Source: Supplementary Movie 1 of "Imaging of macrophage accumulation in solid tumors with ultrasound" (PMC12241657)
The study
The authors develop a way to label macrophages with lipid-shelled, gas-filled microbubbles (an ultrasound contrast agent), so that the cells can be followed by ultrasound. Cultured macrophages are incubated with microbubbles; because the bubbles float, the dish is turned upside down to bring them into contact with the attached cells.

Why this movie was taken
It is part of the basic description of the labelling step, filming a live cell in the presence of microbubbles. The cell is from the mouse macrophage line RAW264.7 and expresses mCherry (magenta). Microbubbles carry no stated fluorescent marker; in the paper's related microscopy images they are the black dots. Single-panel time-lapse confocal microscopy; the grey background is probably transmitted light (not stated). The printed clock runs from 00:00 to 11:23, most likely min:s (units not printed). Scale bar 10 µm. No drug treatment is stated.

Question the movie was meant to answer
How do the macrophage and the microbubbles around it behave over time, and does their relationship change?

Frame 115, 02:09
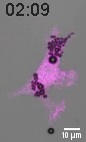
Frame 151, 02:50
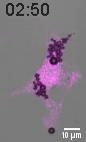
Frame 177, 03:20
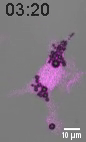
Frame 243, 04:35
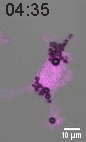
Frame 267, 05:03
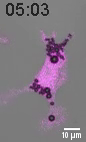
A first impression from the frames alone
Pulling starts at first visible contact, about a minute before mCherry encloses the bubble. Seen: as the faint sheet meets the bubble (about 02:50), the bubble moves about 2 µm inward in 16 s, then slows. The bright ring forms only around 03:45–04:10, when inward motion is slowest. Textbook order is bind, wrap, then transport. Here the order looks like grip and pull, pause while wrapping, then transport. Established knowledge: macrophage filopodia and leading edges can pull bound beads before engulfing them. Inference: two mechanical stages may act on a buoyant gas particle, with the pause marking cup assembly. This is one event.

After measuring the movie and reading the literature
Macrophage tugs bubble before a bright ring forms
In one filmed capture, a macrophage's thin sheet began pulling a gas bubble within seconds of touching it, about a minute before a bright ring appeared, but faint cell material had already spread around most of the bubble before that ring.

First, the limits: this is one capture in one movie, and the tests that would settle the claim (repeat events, a membrane or actin marker, an outside-only dye, a myosin inhibitor) cannot be run. The paper's other two movies show ultrasound experiments and no capture.

A macrophage already full of bubbles reaches for one more. The free bubble sits almost still for over two minutes (jitter 0.033 µm). Faint mCherry touches its near side at 02:37-02:42, and it moves inward by 02:48, about 2 µm in 16 s, peaking near 7 µm/min. The large bubble in the cell moves the opposite way, so this is a real tug. Only a third of the bubble's rim is covered then (8 of 24 directions). Grip and pull before wrapping is therefore supported, and the bright ring comes about a minute later, at 03:39-03:52.

What fails is the meaning given to the ring and the pause. Faint mCherry spreads round the bubble during the pull, reaching 24 of 24 directions by 03:18, and by 03:20 the sheet extends past it. Coverage then lapses to 19 before closing again, so later closure remains possible. Folds just as bright form in the same protrusion without a bubble (02:17, 06:29), and the ring fades while the bubble is retained. Tip contraction accounts for a little over half of the brightening; integrated signal also rises 16%, which cup assembly could explain.

There is not one pull and one pause. Bursts come at 03:25 and at 04:13, the latter with the ring bright, and similar slow spells recur. Speed and ring anticorrelate early (r=-0.82) but not later (r=+0.23). The ring window is slower than 96% of windows up to 08:10 but only 74% overall. Some later 'transport' is cell-body movement: from 04:10 to 05:30 the bubble moves 3.6 µm in the image but closes 1.0 µm on the large bubble.

Best reading (inference, about 65%): sheet capture with stop-start retraction and tip thickening. Cause, force and sealing are untested.

The paper shows this event in Fig. 1e and times uptake at as little as 10 minutes, without describing its order. Figure and movie disagree 2-fold on scale and about 1.2-fold on clock, so speeds are provisional.

Grip, pull, wait, wrap is already published for beads (PMC6032007). What remains new is the gas bubble as target, seen once.

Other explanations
1. Two mechanical stages, the slow phase marking cup assembly (first reader), about 20%. For: pulling starts at 8/24 coverage; coverage closes again and integrated signal rises 16% in the slow phase; ring-window speed 1.52 µm/min is slower than 96% of equal windows from contact to 08:10; ring and speed anticorrelate over 02:51-04:15 (r=-0.82). Against: both series are smooth trends; after 04:15 r=+0.23; over the whole movie 26% of windows are as slow; bursts at 03:25 and 04:13 break the single pause.

2. Whole-cell shortening as the sole cause, about 5%. For: the upper bubble moves 0.83 µm toward the target during the pull. Against: the target moves 1.98 µm. It matters later: over 04:10-05:30 the target moves 3.61 µm in the image but closes only 0.96 µm on the large bubble.

3. Stage drift, flow or buoyancy, about 3%. Against: nearly stationary for 160 s, directional onset at contact, other bubbles moving the opposite way.

4. Unseen filopodia gripping first, about 7%. The bubble drifts about 0.3 µm outward and starts back slowly from about 02:30, before the speed threshold at 02:48. Cannot be excluded at 0.6 µm pixels.

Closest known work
PMC6032007 (opened), nearest: RBL-2H3 cells expressing a fish receptor extend a thick actin-rich protrusion, hold a bead about 10 s, rapidly retract it, then after about 100 s a second pseudopod wraps it. Grip, pull, wait, wrap is therefore published. Differs: opsonised bead, other cell and receptor, actin reporter. Left as new here: only the target (lipid gas microbubble) and cell (RAW264.7), in one event.
PMC3791455 (opened): filopodia hold E. coli, a lamellipodium goes beneath, then a cup forms; it cites Kress 2007 for filopodia pulling targets (Kress not opened). Differs: no inward movement before lift-off.
PMC7262594 (opened): Drosophila macrophages envelop with lamellipods or draw material in with filopods. Differs: in vivo corpses.
PMC7948798 (opened): cups can start at filopodium tips with tip thickening; FcγR cups 2-3 min, sinking 10-25 min. Differs: opsonised red cells; no pull-then-wrap timing in the passages read.
PMC5662700 (opened): RAW264.7 uptake of polymer microbubbles; time-lapse used PBS-filled shells, first uptake 25-75 min, images not shown. Differs: no capture mechanics.
No frame-by-frame capture of a lipid gas microbubble turned up in the 10 searches.

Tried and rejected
Tests needed but not possible here: repeat captures, membrane or actin marker, outside-only dye, blebbistatin, z-stack. Not run: coverage at other thresholds than 8 units (quadrant means in a check give the same order).
Duplicate frames: none among the 301 kept frames. Leg-bubble track in a check: rejected, because it stayed near (44.5, 94.5) while the lowest leg bubble visibly moved outward, so it had slipped to a neighbour; my earlier use of it is withdrawn. A faint smudge had too little contrast to serve as a drift reference. Ring-speed correlation: strong only in the short window, r=+0.23 afterwards. Ring-window speed: 4% or 26% depending on range, not decisive. The 02:42 far-side onset is not used as wrapping, because colour blur reaches 2-3 px. 'Most of the brightening is concentration' was too strong: a little over half. The first tracker crashed and was rewritten.

